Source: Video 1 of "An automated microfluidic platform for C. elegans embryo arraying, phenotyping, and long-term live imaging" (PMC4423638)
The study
The authors build a transparent PDMS chip, sealed to a glass coverslip, in which C. elegans worms are cultured and their naturally laid embryos are moved by liquid flow alone, with no valves on the chip, to an incubator array for long-term imaging.

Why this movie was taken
It is part of the description and testing of the array's fluid handling. The array is a serpentine channel whose neighbouring branches are connected by small compartments called micro-incubators (final design 35 µm wide, 38 µm long, 35 µm high). Flow is driven by external, computer-controlled syringe pumps. The view is a single transmitted-light panel of part of the array, with no fluorescent marker; the dark oval objects are embryos. Scale bar 50 µm. Strain, flow rate, flow direction and frame interval are not stated for this movie, and no clock is printed. It is not stated whether the incubators shown are the final design.

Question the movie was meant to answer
How do embryos move and behave in the channels and at the micro-incubators when the flow is controlled from outside?

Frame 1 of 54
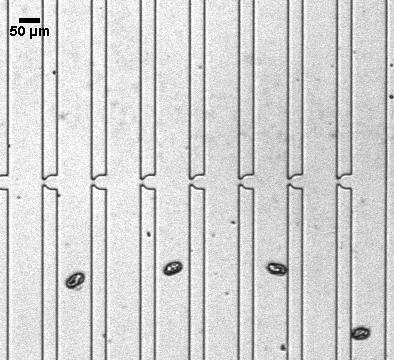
The system is a set of C. elegans embryos suspended in liquid inside a serpentine channel. Each embryo is sealed in a stiff, chitin-containing eggshell over an inner permeability barrier, which lets it develop outside the mother and, in general, tolerate handling by flow. It cannot swim at this stage, so its travel should report the fluid forces on it while development proceeds inside on a much slower timescale.

Four embryos are in view, each about 45–50 µm long and 30 µm wide, as expected for this species. Their dark rims come from refraction at the shell and dense contents; the stage cannot be read at this magnification. The branches are roughly 80 µm wide, so an embryo can pass and turn freely, and the long axes here lie mostly across the channel.

Every micro-incubator in view is empty. Each has an embryo-sized mouth narrowing to a neck of about 12 µm, which should let liquid leak into the neighbouring branch but stop an intact egg. The embryos occupy alternate branches, all on the same side of the incubator row, and two lie close to or against a wall. One frame cannot show whether they are moving. The test is whether pump-driven flow carries them to the mouths, and whether they enter, stay or pass by.

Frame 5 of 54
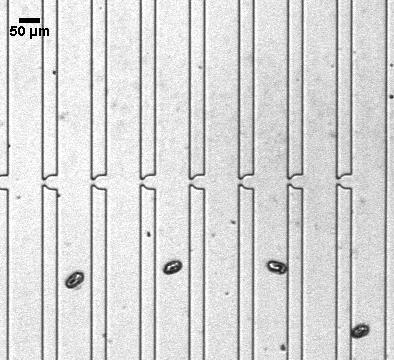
The embryos are beginning to be carried passively by the liquid, very slowly: all four shift the same way, toward the micro-incubator row, while dark specks nearby stay put, so this is not a drift of the view. The net displacement is about 5 µm for the lowest embryo, 4 µm for the other one near a wall, and 2–3 µm for the two farther from the walls. All four move mainly midway through the interval and then slip back together by about 0.5–2 µm, so the liquid itself probably reverses briefly. This suggests weak, unsteady flow, though the pump state is unknown. A shared direction in alternate branches is what a serpentine predicts, because every second branch carries liquid the same way.

The lowest embryo also turns, its end nearer mid-channel leading and its wall end lagging, and swings partly back during the slip. Shear would do this, since liquid moves slowest at the wall, and friction or adhesion there could add to it. Small changes in the embryos' internal pattern could reflect rolling or focus rather than development. No embryo has reached an incubator mouth.

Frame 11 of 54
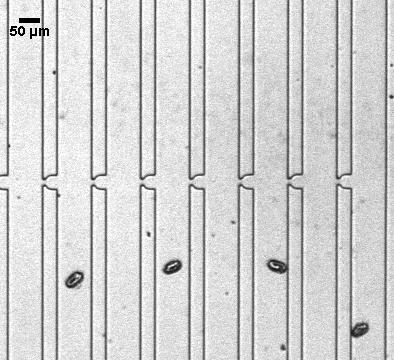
The embryos are still being nudged rather than transported, and the nudges are pulsed and shared. All four step toward the incubator row together early in the interval, settle back together, hold or slip slightly, then step forward again at the end. The net gain is only about 3 µm for the lowest embryo, 2 µm for the one near the neck-side wall and about 1 µm for the other two, while the specks stay fixed.

Shared timing in four separate branches favours one fluctuating flow over independent sticking and release at the walls. The stepped drive of a syringe pump, which is known to pulse the pressure in a chip (PMC5378403), with elastic recoil of the tubing and PDMS, could cause this, but the movie does not show the pump.

The lowest embryo rocks in step with these pulses, and its mid-channel end again leads its wall end, so it ends tilted further along the channel, which supports wall shear or drag. The inner patterns change with these small steps, more consistent with the rigid egg rolling or tilting than with development. All incubators remain empty.

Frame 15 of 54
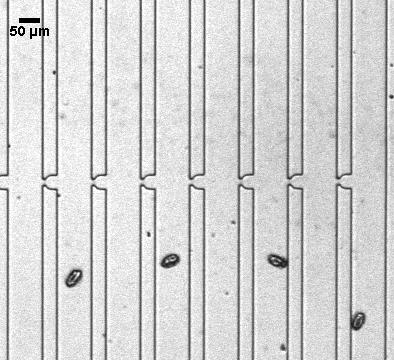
The embryos are shifting from small nudges to sustained transport, with almost none of the earlier backward slipping. The lowest embryo gains about 20 µm, mostly at the end; the two middle ones gain about 12–14 µm with growing steps, but the far-left embryo gains only about 5 µm while turning slightly toward the channel axis. The shared acceleration fits flow building up after a pump starts, probably as tubing and PDMS stop absorbing the pressure.

The lowest embryo turns before it travels: it swings nearly parallel to its wall while barely advancing, then moves off. Shear would turn a rigid ellipsoid this way, and release from a sticky wall or floor contact could explain the late jump.

Distance from the walls now looks a poorer predictor of speed than my earlier notes implied, because the far-left embryo is well clear of the walls yet lags. Its branch is not stagnant: a faint particle farther along the same branch drifts about 19 µm in the same time. The egg is therefore more likely dragging on the floor or ceiling than sitting in weaker flow. The eggs keep their shape, and all incubators remain empty.

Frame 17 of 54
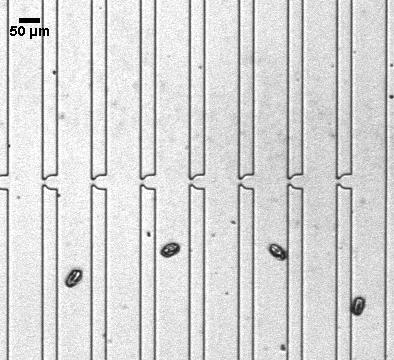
The flow now carries three embryos steadily toward the incubator row while the far-left one stays held. The lowest travels about 35 µm, the central one 27 µm and the one near the wall 22 µm, each in two nearly equal steps, so the earlier acceleration is levelling off. The far-left embryo does not advance measurably.

Liquid is flowing in the far-left embryo's own branch, because a faint particle beyond the incubators there drifts about 19 µm meanwhile. Attachment or friction at the floor or ceiling therefore explains the lag better than a weaker current. Sideways position also fails to explain speed: the lowest embryo is fastest although it hugs a wall. Its height in the channel or surface contact probably matters too.

Rotation fits shear better. The embryo near the wall tilts further along the channel, its mid-channel end leading, whereas the central embryo, where sideways shear should be smallest, keeps its angle. All the incubators remain empty, still more than 150 µm ahead of the nearest embryo.

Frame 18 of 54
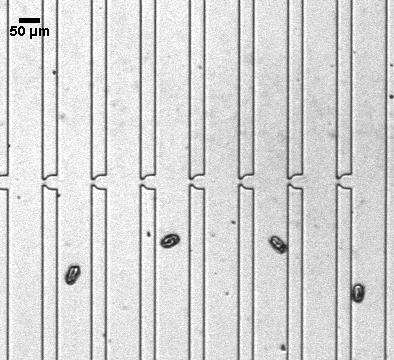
The liquid is now moving all four embryos toward the incubator row, and the far-left one has begun to come free. In this single step the lowest travels about 30 µm, the central one 21 µm and the one near the wall 18 µm. Each covers roughly 1.6 times its previous step and the ranking is unchanged, so the shared flow is probably still strengthening, unless the frames are unevenly spaced. My note that the acceleration was levelling off was premature.

The far-left embryo advances about 7 µm and swings closer to the channel axis, its leading end moving more than its trailing end. Because it lies near mid-channel, where sideways shear is weak, this looks more like pivoting on a dragging or sticky contact than turning in shear. Rising drag overcoming that contact would explain its late start. The lowest embryo is now almost parallel to its wall. All incubators remain empty, with the nearest embryo still about 140 µm away.

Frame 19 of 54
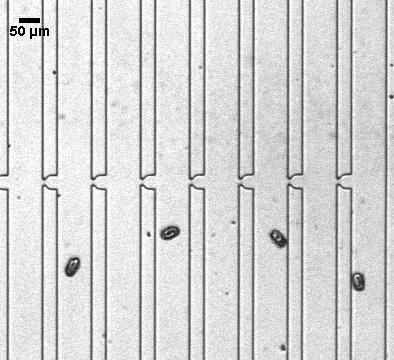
The far-left embryo has now come free and is carried with the others: it advances about 20 µm, up from 7, matching the central embryo (19 µm). With all four embryos in the same flow, this supports my view that a local contact held it back rather than a weaker current in its branch. It keeps its angle as it moves, as expected for an egg near mid-channel once it is no longer pivoting on a contact.

The others travel slightly less than in the previous step (lowest 28 µm, near-wall 15 µm), so the flow may have stopped strengthening, although one interval cannot establish a plateau.

The lowest embryo turns slightly past parallel, its leading end now tipping toward the wall. Its rotation continues in the same sense, as shear on an elongated rigid body predicts. It hugs the mouth-bearing wall, whereas the near-wall embryo travels along the neck side. All incubators remain empty, with the nearest embryo about 120 µm away.

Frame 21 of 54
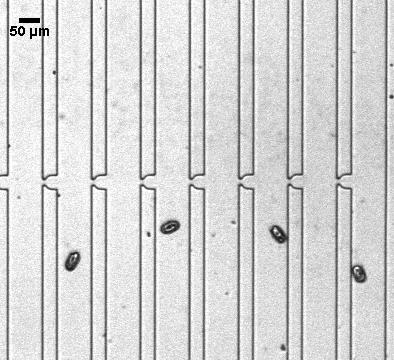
The flow carrying the embryos is now fading, and all four slow together before reaching the incubators. The lowest embryo advances about 14 µm and then only 3–4 µm, down from 28 µm in the step before; the far-left and central ones go from about 20 µm to 10–11 µm and then 2–4 µm, and the near-wall one follows suit. A proportional slowdown in separate branches points to a drop in the shared drive rather than each egg sticking again. At this scale inertia is probably negligible, so eggs should not coast: their gradual slowing would trace the liquid itself, perhaps residual pressure relaxing after a pump stops or slows.

The far-left embryo still keeps pace with the central one, supporting its full release. The lowest embryo alone turns clearly, its leading end tipping further toward the wall, as shear there predicts. The last plateau suggestion therefore marked the start of a decline. All incubators remain empty, with the nearest embryo about 105 µm away.

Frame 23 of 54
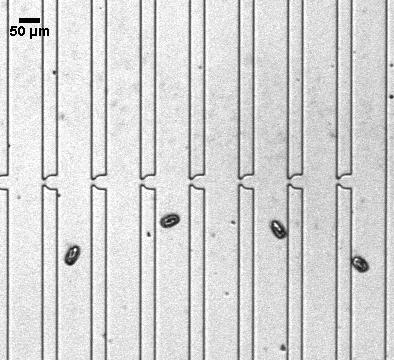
The liquid is picking up again, so the embryos are in a pulsing flow rather than a stopping one. The far-left and central embryos each advance about 5 µm and then 10 µm, the near-wall one about 2–3 and then 8–9 µm, and the lowest about 6 and then 17 µm. This shared recovery weakens my suggestion that residual pressure was relaxing after a pump stopped. A periodic dip in pump delivery, or a change in the external command, fits better, though neither can be seen.

The lowest embryo is now clearly tumbling. Its leading end stays near the wall while its trailing end swings out and forward, leaving it oblique across the stream, and its centre moves about 3 µm off the wall. Shear explains the direction, and contact at the wall end may help the rigid egg lever itself outward. The near-wall embryo turns slightly the opposite way, as shear from the opposite wall predicts. All incubators remain empty, with the nearest embryo about 90 µm away.

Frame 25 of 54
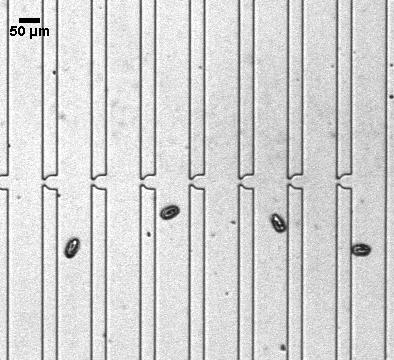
The liquid is carrying all four embryos at a nearly steady rate, so the recovered flow has levelled off, at least briefly, at roughly half its earlier peak. The far-left and central embryos advance about 9–10 µm per step, the near-wall one 7–8 µm and the lowest 16–17 µm, close to their last step. A single dip and recovery therefore does not establish the periodic pump delivery I suggested.

The lowest embryo keeps tumbling, from oblique to square across the stream. Its outer end advances about 50 µm while its wall end slides only about 20 µm along the wall, so it is neither pinned nor moving with the free liquid. Shear would produce this difference: an elongated rigid egg lingers when aligned with flow and turns fastest when crosswise. The other three largely hold their angles. All incubators remain empty; the central embryo is nearest, about 70 µm short and on the mouth side of its branch.

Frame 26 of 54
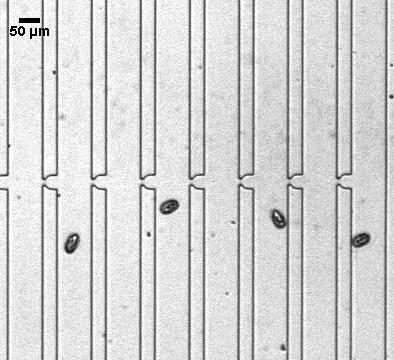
The flow carrying the embryos is strengthening again, so the steady rate in my last note was only a brief pause in the rise. The far-left and central embryos advance about 11 and 13 µm, the near-wall one about 10 µm and the lowest about 24 µm, all more than in the previous step.

The lowest embryo gains most, probably because it lies across the stream and its outer end reaches faster liquid. That end moves about 35 µm while the wall end slides only about 11 µm, turning the rigid egg past square so that its outer end now leads. It has passed through the crosswise position without jamming against the wall, which supports tumbling in shear with sliding contact.

The central embryo, now about 60 µm short of the incubator row, shifts only 1–2 µm toward the mouth-bearing wall, too little to show liquid being drawn through the neck. All incubators remain empty.

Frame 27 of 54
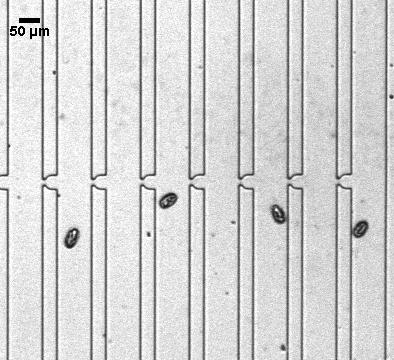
The flow is still carrying all four embryos toward the incubators, but it is strengthening little: the far-left and central embryos advance about 12–14 µm, the near-wall one about 11 µm and the lowest about 26 µm, only slightly more than before. The lowest embryo swings from oblique toward alignment with its wall, its outer end moving about 35 µm and its wall end about 15 µm, so it is completing the half-turn that shear should give an elongated rigid egg.

The central embryo now turns in the same sense, its mid-channel end leading, and its centre shifts about 3 µm toward the mouth-bearing wall. Its centre is about 45 µm short of the incubator row. Shear explains the turn, because it lies slightly to the mouth side of mid-channel. The sideways shift continues the small one in my last note, so a weak draw through the neck is now plausible, but the turning itself could also produce it. All incubators remain empty.

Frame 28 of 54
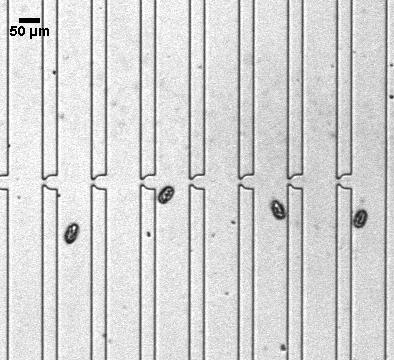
The liquid now appears to be drawing the central embryo sideways as well as along its branch, as flow through a micro-incubator neck would. It advances about 14 µm while its centre shifts about 5 µm toward the mouth-bearing wall, continuing the earlier shifts of 1–2 and 3 µm. Its leading end is now level with the near edge of the mouth, though still outside it.

The lowest embryo also turns toward alignment, yet its centre does not move measurably sideways, so turning alone looks a weaker explanation for the central one's shift. This is only a partial control, because the lowest embryo already lies beside its wall. The far-left and near-wall embryos, farther from a mouth or on the neck side, hold their sideways positions too.

Forward travel is almost unchanged (far-left 12 µm, near-wall 10–11, lowest 25), so the main flow is nearly steady. All incubators remain empty; capture is not yet shown.

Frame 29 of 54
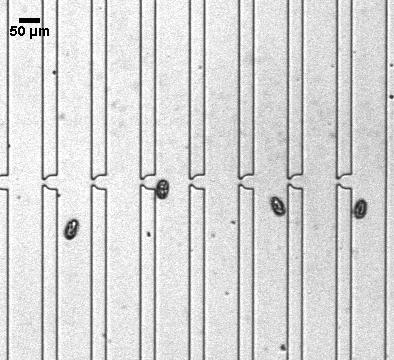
The liquid is now pulling the central embryo toward its micro-incubator more clearly: its sideways shift grows from about 5 to 8 µm, while it still advances about 13 µm. The leading end swings some 22 µm toward the mouth while the trailing end swings about 6 µm the other way, away from the wall, so the rigid egg turns by nearly 40 degrees and becomes parallel to the wall. The shear that has turned other eggs acts in the same sense, but a sideways shift that grows as the mouth nears is better explained by liquid leaving through the narrow neck.

The other three embryos keep their sideways positions and advance slightly less than before (far-left about 9–10 µm, near-wall 8, and the faster one, now along the mouth-bearing wall of the far-right branch, about 23). A stronger main flow therefore cannot explain the central egg's shift.

Its front half is now alongside the mouth and its flank lies close to the near lip. It has not entered, and could still lodge there or be swept past.

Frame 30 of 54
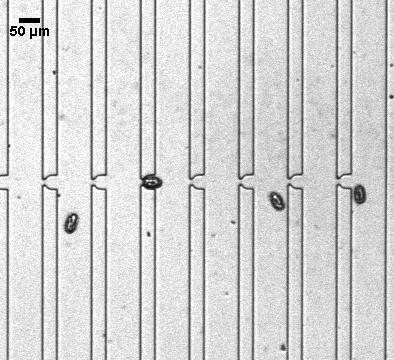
The draw through the neck has now captured the central embryo, filling the first micro-incubator. In one step its centre moves about 23 µm sideways, up from 8, and the egg turns by nearly a right angle. The simplest path is that its leading end entered the mouth while the rest swung in behind. It now sits lengthwise with its front against the neck and about 15 µm of its rear still in the channel. The neck has stopped the egg without visible deformation, as expected for a stiff shell at this gentle flow, and has probably lost much of its through-flow. Whether the egg stays is untested.

The other three embryos each travel roughly 1.5 times farther than before (far-left about 14 µm, near-wall 12, far-right 35), so the shared flow probably strengthened, unless frame spacing varied. The far-right embryo now has its front level with its mouth. It shifts about 2 µm toward it, with its leading end tipping that way, a possible start of the same capture.

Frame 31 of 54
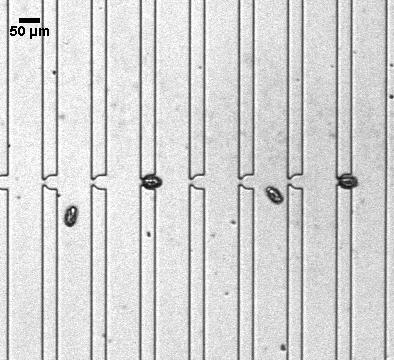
The draw through the neck has now captured a second egg: the far-right embryo fills its micro-incubator. Within one step its centre moves about 26 µm sideways and 30 µm forward, and the egg swings from nearly parallel to the wall to lengthwise in the chamber, its front at the neck and about 15 µm of its rear still in the channel. Matching the central embryo's result makes a chance collision unlikely, though the path between frames remains unseen.

The central embryo does not move while the far-left one travels farther than before (about 17 µm, up from 14), so this lodging withstands a modestly stronger flow for at least one step.

The near-wall embryo advances about 15 µm and shifts 6 µm away from the neck side, its leading end tipping toward the mouth opposite. This fits liquid leaving through that mouth, perhaps helped by liquid entering from the neighbouring neck. The far-left egg, still about 80 µm short, shows no clear sideways pull, suggesting that the draw is local.

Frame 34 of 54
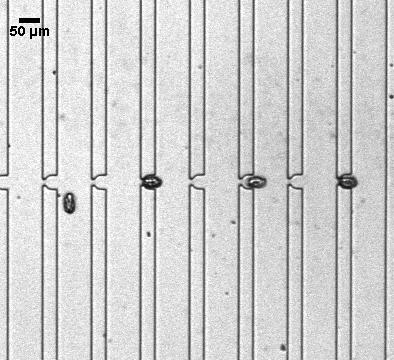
The draw through the neck is now pulling in the third embryo, the one that travelled along the neck side, and this time the entry itself is visible. Its leading end swings toward the opposite mouth, reaches the lips and slides inside while the body lines up behind it, supporting the front-first path I inferred for the other two. It is not yet seated: its centre is still about 12 µm short of their position, and more than half of it remains in the channel.

The main flow is meanwhile weakening, with the far-left embryo advancing about 13, 11 and then 7 µm and a faint particle beyond the incubators in that branch slowing in parallel. Yet the third embryo's sideways steps grow, from about 10 to 15 and then 18 µm, so the pull strengthens locally near the mouth and can bring in an egg from across the branch.

Both seated embryos stay put without visible recoil as the flow drops. The far-left one becomes nearly parallel to its walls, about 50 µm short, with only a slight shift toward its mouth.

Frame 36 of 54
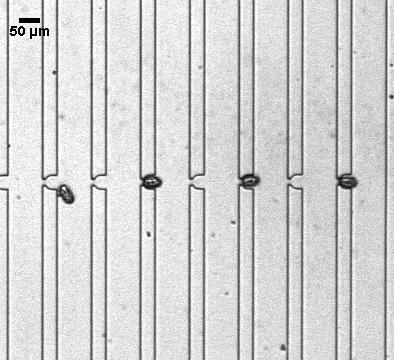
The draw through the neck has finished seating the third embryo and is now turning the fourth toward its mouth. The third slides about 11 µm inward in the first step and 1 µm in the next, then rests with its front at the neck and its rear still in the channel, matching the other two. Near-identical seating suggests that the stiff shell and chamber geometry set the stopping point, and all three hold there.

The far-left embryo advances about 9 and then 13 µm, up from 7, while its centre shifts about 3 and then 5 µm sideways. Its leading end swings some 20 µm toward the mouth while its trailing end swings a few micrometres the other way, repeating the central embryo's approach. Wall-side shear would turn it the same way, but the growing sideways pull favours liquid leaving through the neck. Its speeding up in the second step probably reflects a recovering main flow, because a faint particle farther along the branch, beyond the mouth, also speeds up, from about 6 to 11 µm. Its front now lies at the near lip, still outside.

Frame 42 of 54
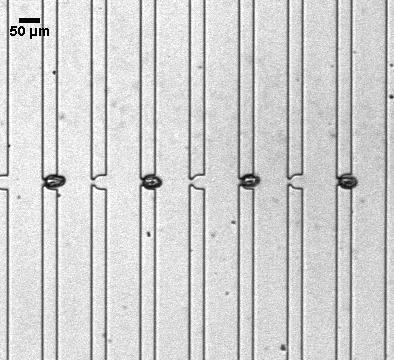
The draw through the neck has captured the fourth embryo, so all four eggs in view are now lodged, each in its own micro-incubator. Its front slips past the near lip while its rear swings about 40 µm along the channel, so the rigid egg pivots to point into the mouth before it really moves inward. Sideways steps stay at 3–4 µm during the turn, jump to about 13 µm once the egg is aligned, then fall to 3 and nearly 0 µm as it stops. Lip contact may have limited entry until then, but the flow also nearly stalls just before the jump: a faint particle beyond the mouth pauses and then moves on.

This capture takes several steps, whereas the first two finished within one, consistent with the weaker flow. The egg, the longest of the four, rests slightly tilted with nearly 20 µm still in the channel.

The other three do not move, even though the particle then travels about 14–15 µm per step, as fast as at any time before. This shows that liquid still runs past a newly lodged egg; plugging the neck may itself send more along the branch. The empty incubators open into branches where no egg appeared, so they are untested rather than failures.

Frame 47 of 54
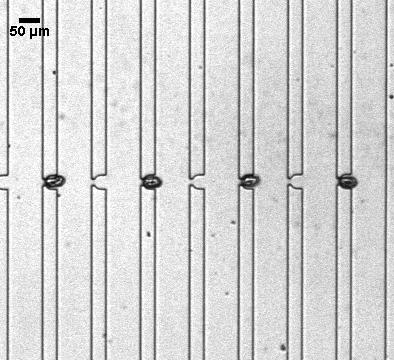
All four embryos stay lodged, each in its own chamber, so the captures are stable under the present conditions. Three show no measurable slip, turn or recoil over five frames. The last one to enter also keeps its position to within about half a micrometre and its slight tilt, with its rear still projecting into the channel, but its internal pattern changes gradually: new contrast appears in the rear half. With the outline almost fixed, this fits a small roll about its long axis or a tilt out of the focal plane as it beds in, rather than development, although a change inside the embryo cannot be excluded.

What holds them is unresolved. Continued flow would press each egg against its neck, but friction with the chamber walls could hold it with the flow stopped. The faint particle that had been drifting along the last egg's branch leaves view at the start of this interval, and no free egg is left, so nothing then reports whether liquid is moving. Retention against a strong or reversed flow therefore remains untested.

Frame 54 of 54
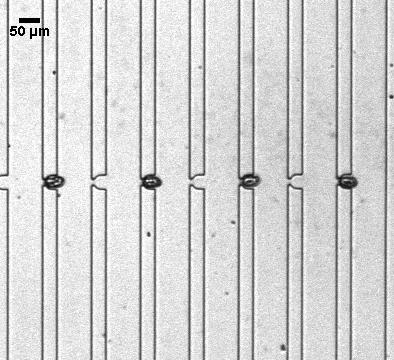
The last embryo to be captured is still settling slightly, while the other three stay lodged. Its raised rear end swings down a few degrees early in the interval until the egg lies nearly along the chamber axis, and its rear draws in by 1 µm at most. The shift is close to the measurement limit, but the straighter posture persists in the later frames.

A weak remaining push through the neck probably seats the rigid egg against its walls, though relaxation of the soft PDMS or fading pressure could do the same. Its internal pattern goes on changing along with this movement and then steadies with it, which fits a small roll or tilt rather than development.

The movie ends with four of four arriving embryos held, one per incubator, without visible shell deformation. It does not show whether they stay put under stronger or reversed flow, or go on to develop normally.

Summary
*C. elegans* embryos behave here as stiff, passive bodies that flow carries, turns and finally lodges. Frame interval is unknown, so times are frame numbers. Four eggs start in alternate branches, nudged only a few micrometres in shared pulses, with brief shared back-slips, until about frame 11. Sustained transport follows, peaks around frame 18, dips near 21 and recovers, with shared timing across branches; eggs still free at 30–31 are carried about as fast as or a little faster than the recovered rate before. The far-left egg lags until about 18–19 although a faint particle shows liquid moving in its own branch, so surface contact probably held it. The far-right egg tumbles along its wall between 18 and 27. Near a mouth, the sideways pull grows, most simply because liquid leaves through the narrow neck. This captures the central egg by frame 30, the far-right by 31, the near-wall by 36 and the far-left by 42. Visible entries are end-first, with the body aligning behind, and each egg stops at the neck. The particle shows flow still running, near its earlier peak, at 41–42 while the lodged eggs hold. All four remain held to frame 54, the last having rolled or tilted slightly into place (43–50). Embryonic development is not resolved.

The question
The movie answers this partly. It clearly shows that embryos move passively with the flow, rotate near walls (frames 18–27), are drawn sideways near a mouth (28–36) and lodge one per micro-incubator (30–42), with four of four arriving eggs held to frame 54. The near-wall egg's capture from across its branch (31–36) shows that starting beside the mouth-bearing wall is not required. Shared speed changes fit external control, but pump commands are not shown, so cause and timing cannot be matched. The movie does not test stronger or sustained reversed flow, a second egg arriving at an occupied incubator, or later development. The paper's Videos 11 and 12, on high pressure and on washing by a flow pulse, show that holding has a limit: lodged eggs are pressed forward, bulge into the necks and then leave the incubators.

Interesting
1. The far-left embryo stayed almost still while the others moved, then pivoted free and kept pace (frames 15–19). A particle in the same branch drifted about 19 µm over frames 15–17 while the egg moved less than 1 µm, so weak flow there does not explain it. Its eggshell may have stuck to the floor or ceiling through material on its surface; a faint smudge lay against its flank until about frame 13 and was not left behind in the channel. Confidence is moderate for surface contact and low for its chemistry, since friction or the egg's height could also act. Coating the channel, washing eggs and measuring release flow would test this.

2. Eggs reached the necks without visible shell deformation (frames 30–54), consistent with a rigid chitin-containing shell (PMC5603424) under gentle flow. Stiff does not mean undeformable: in Videos 11 and 12 eggs squeeze into the same kind of neck under strong flow. Confidence is moderate for shape, but low for harmlessness, because small strains and internal effects are unresolved. Raising pressure stepwise, then comparing permeability-dye entry, division timing and hatching with unloaded eggs, would test it.

3. Each egg entered or lodged end-first, so capture aligns the embryo's long axis with the chamber; the single egg in Video 4 does the same. Geometry alone may impose this, because eggs here are about 47–51 µm long and 30 µm wide while the mouth is about 33 µm across. Which end leads may be random or biased by egg shape or mass distribution. Confidence is high for alignment, but anterior and posterior are unreadable here. Scoring many eggs with a polarity marker such as PAR-2 would settle it.

